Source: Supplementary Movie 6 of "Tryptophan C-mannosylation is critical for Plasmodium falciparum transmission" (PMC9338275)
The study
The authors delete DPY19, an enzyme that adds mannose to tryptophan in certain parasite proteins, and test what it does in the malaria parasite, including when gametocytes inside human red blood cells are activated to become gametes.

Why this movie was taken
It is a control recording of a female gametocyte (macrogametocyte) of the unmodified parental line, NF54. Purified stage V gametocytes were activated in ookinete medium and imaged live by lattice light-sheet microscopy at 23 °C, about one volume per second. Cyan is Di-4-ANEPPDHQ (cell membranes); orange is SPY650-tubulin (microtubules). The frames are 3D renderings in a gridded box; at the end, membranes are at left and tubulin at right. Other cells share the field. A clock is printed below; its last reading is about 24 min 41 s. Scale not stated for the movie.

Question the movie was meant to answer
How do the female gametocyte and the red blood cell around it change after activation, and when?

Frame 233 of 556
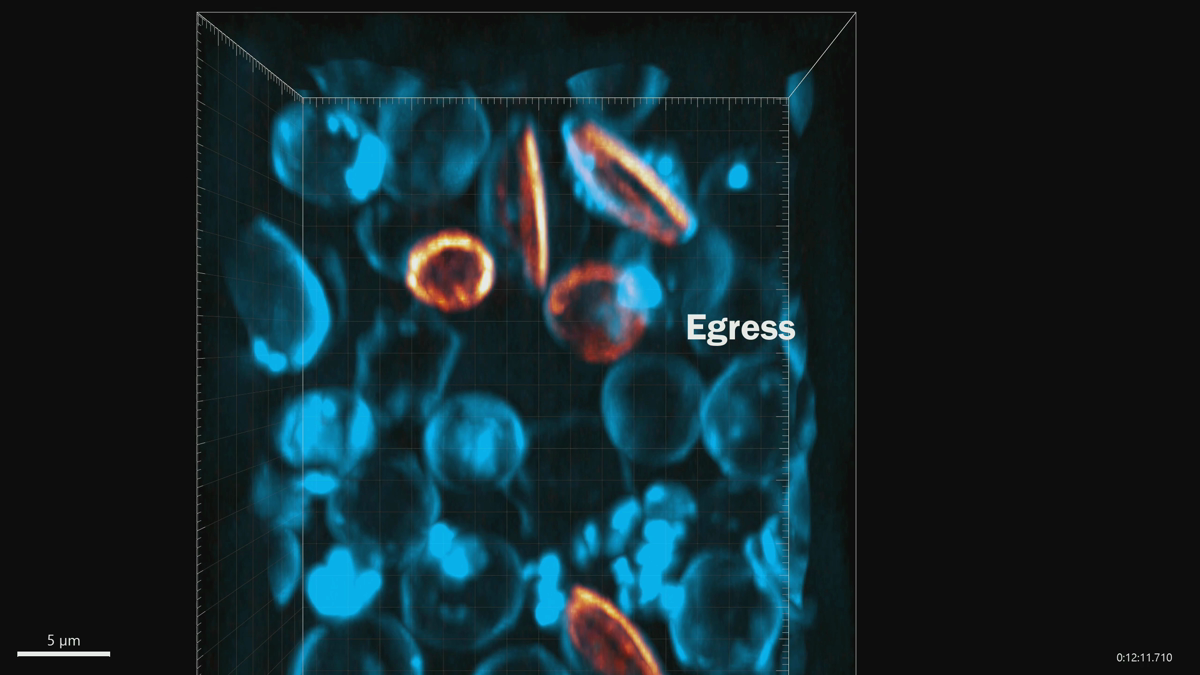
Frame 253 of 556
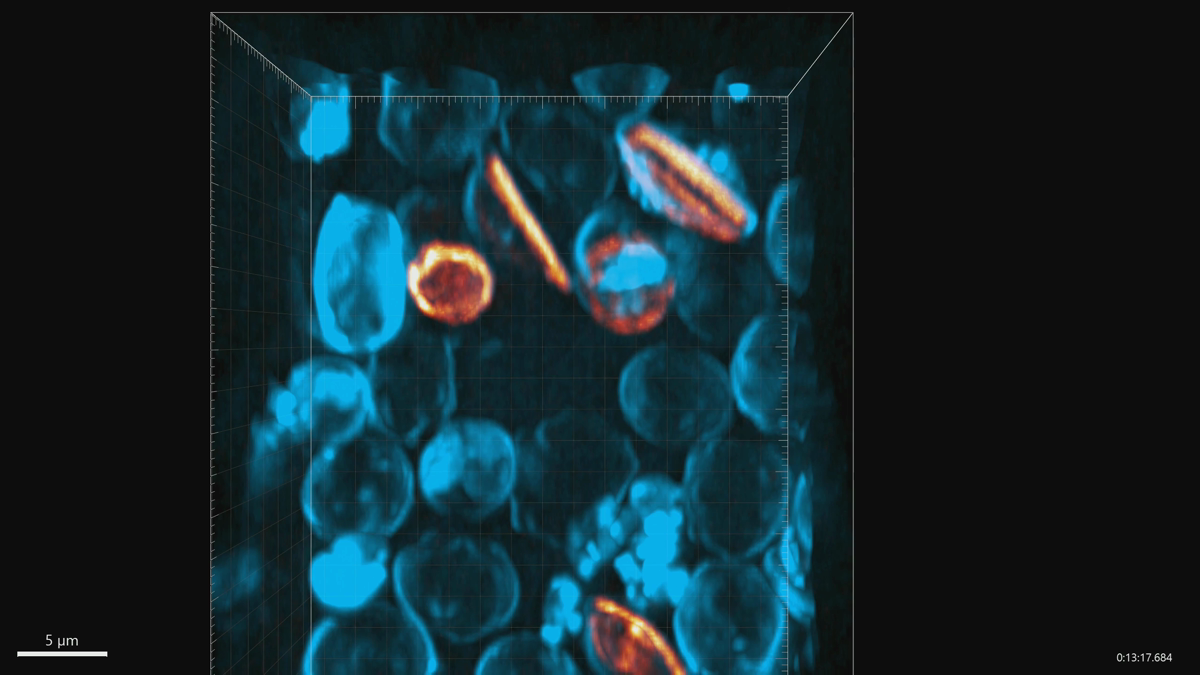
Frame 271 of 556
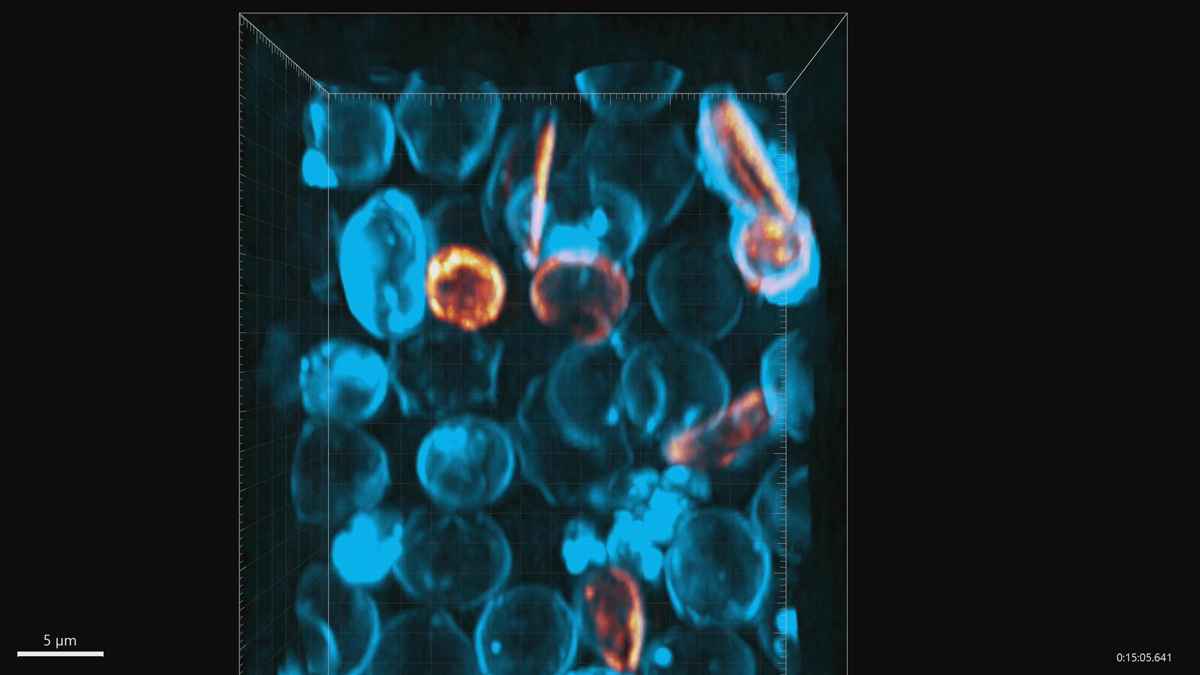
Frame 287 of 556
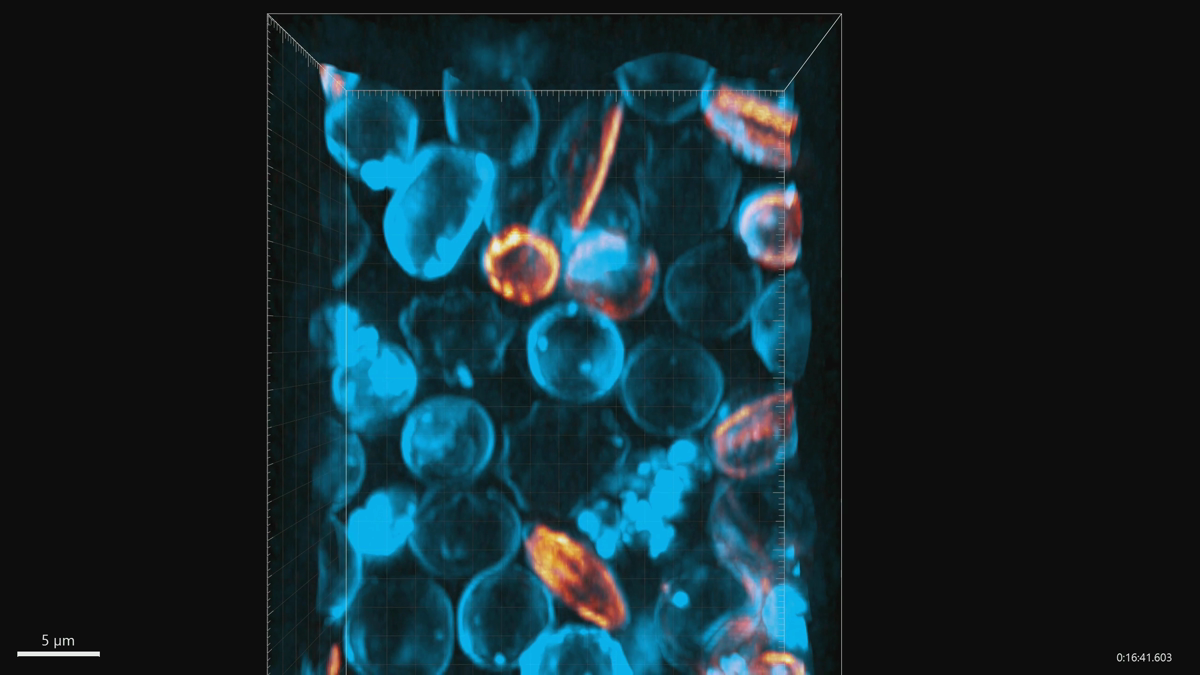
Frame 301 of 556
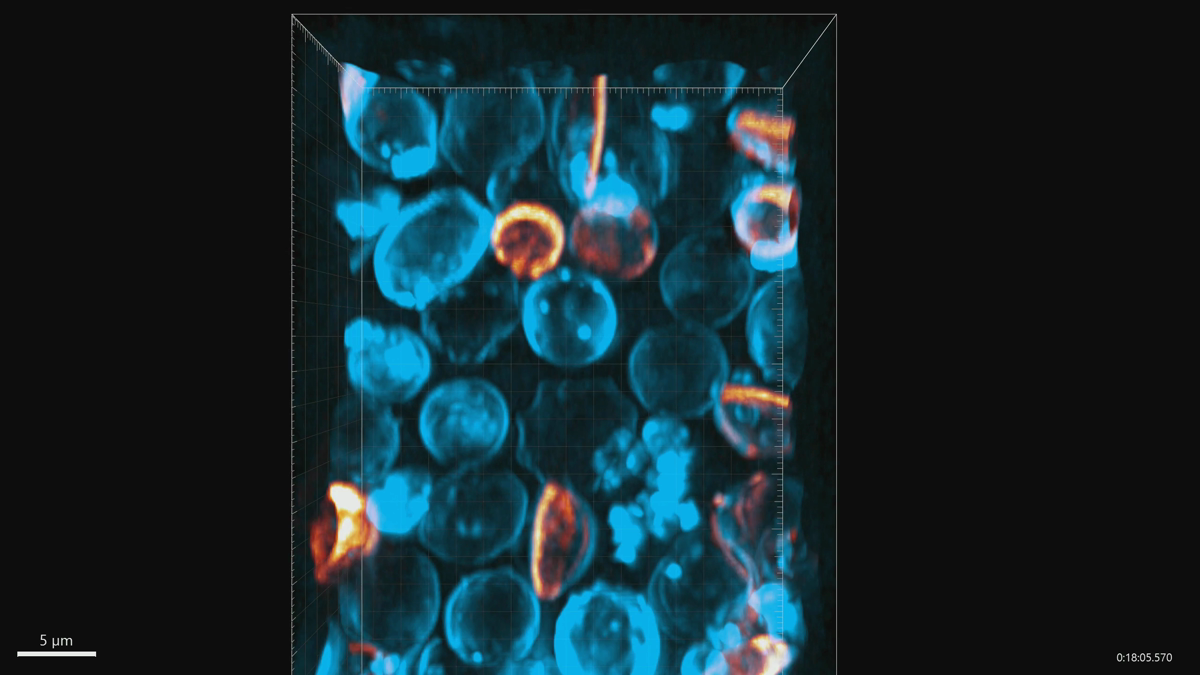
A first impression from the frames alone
The empty red cell ghost stays tethered to the female gamete for almost 14 minutes. Seen: from 11 min 06 s (frame 206) the parasite lies beside a round, tubulin-free membrane joined to it by a bright clump. The clump rolls with the parasite and is still attached at 24 min 41 s (frame 555), after the edge-on gametocyte that crossed this area has gone. Inference: leaving the host cell and shedding it are separate steps, and the vesiculated membrane at the mouth may act as an adhesive plug. A tether could limit male access to the gamete or keep it among red cells. Crowding, or the absence of gut-like shear, could also explain it.

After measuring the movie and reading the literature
Female malaria gamete keeps membrane clump after exit
In one filmed female malaria parasite, the cell left its red blood cell within about six seconds, and a bright membrane clump stayed against it, as seen in projection, at nearly all times checked over the next 13.6 minutes, with a dome beyond it that is probably the emptied cell.

One female exit could be examined, so everything here concerns 1 of 1 cell. Three needed tests could not be made: whether clump and parasite touch in depth, whether they rotate rigidly together, and an automatic track of the empty cell, which failed. 

When a malaria female is activated she must leave two membranes, the vacuole and the red cell. In this control cell the exit is abrupt. At 10:59.7 a dim ring encloses the parasite. One clock step later, at 11:05.7, an empty ring lies about 1.4 um from that place, with no more tubulin signal than an intact erythrocyte, and the parasite is outside it. The fitted ring is smaller at first (2.6 against 3.2 um) but 3.1 um at frame 214. A chance neighbour is unlikely. A bright clump, preceded by dots on the cell from about 9:24, lies at the junction. 

To about 18:05, and again from 18:53 to 24:41, the clump's edge lies inside the fitted outline of the parasite in projection, while its bearing changes from about 30-40 to 105-150 degrees in the first span. The measure leans towards contact, because it searched only near the parasite and the circle sometimes slipped. An unattached gametocyte also stayed near in the first span, so closeness alone proves little; its bearing changed less. 

The empty cell is clear to 11:54, faint or hidden for about two minutes, and a dome is seen beyond the clump from about 14:12 to the end. That this is the same ghost is inferred. 

In Movie 1 one NF54 male shows the same arrangement for minutes, and the clump stays until exflagellation. The authors outline parasite and ghost together there as 'Full egress'. In the other four movies opened no comparable full exit was available. 

The paper scores female egress by frequency and time. Fig. 4f shows this cell at 11:01 with ghost and clump in the box, without a later view. The nearest opened paper reports P. falciparum gametes leaving by one opening and lying beside ghosts; in P. berghei, vesicles stay near the female for several minutes. What is left is one attachment time in one female. 

Whether the clump is adhesive, what it is made of, and whether it affects males or location are untested. A still, crowded chamber may be enough. This is a modest detail that could be scored in the authors' 20 full-egress females.

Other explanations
Intact neighbouring erythrocyte taken for the ghost: at exit against, since the envelope goes and an empty ring appears nearly in place in one 6 s step; for, the fitted ring is smaller at 204 and cells overlap late. 0.05 at exit, 0.25 for the dome by 24 min.
Crowding alone, no bond: for, an unattached gametocyte stays near over 204-301; against, the clump remains closer and changes bearing without a projected gap, though the gap measure leans towards contact. 0.2.
Incomplete egress, parasite seated in the mouth of the cell: for, the rim is unresolved; against, the authors label the cell extracellular. 0.2.
Outside debris or dye aggregate: against, dots form on the cell before exit and Movie 1 has the same. 0.07.
Stain or light damage preventing shedding: untested; the authors call the method gentle. 0.15.
These overlap and need not sum to one.

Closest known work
PMC4194377 (opened, passages), the nearest: P. falciparum, at least 50 live events through a single exit point; gametes beside erythrocyte ghosts with one large opening; in 5 of 30 male events gametes transiently associated with ghosts. Same: whole ghost beside the gamete. Left as new: one lifetime of apparent attachment in one female.
PMC5824807 (opened, passages): P. berghei; vacuole vesicles leave by one pore, the gamete slides out, host membrane shreds, vesicles stay near the female for several minutes. Same: vesicles at the exit that persist. Differs: here the ghost looks round, not shredded.
PMC8853644 (opened, passages): P. falciparum males, full, no or incomplete egress; no female ghost lifetime found.
PMC5104695 (search result abstract only): MTRAP in vacuole rupture and egress.

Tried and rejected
A first parasite track with a 3.2 um circle drifted; the 2.7 um circle is better but slips in some frames. The ring fit of the ghost failed by frame 222, so ghost persistence rests on inspection. The earlier wording that the clump 'turns with' the parasite was dropped: only its bearing was measured. Movie 7 has a cup-shaped membrane near a cut-off gametocyte, origin unknown, not counted. A search on ghost retention and fertilisation found nothing relevant.

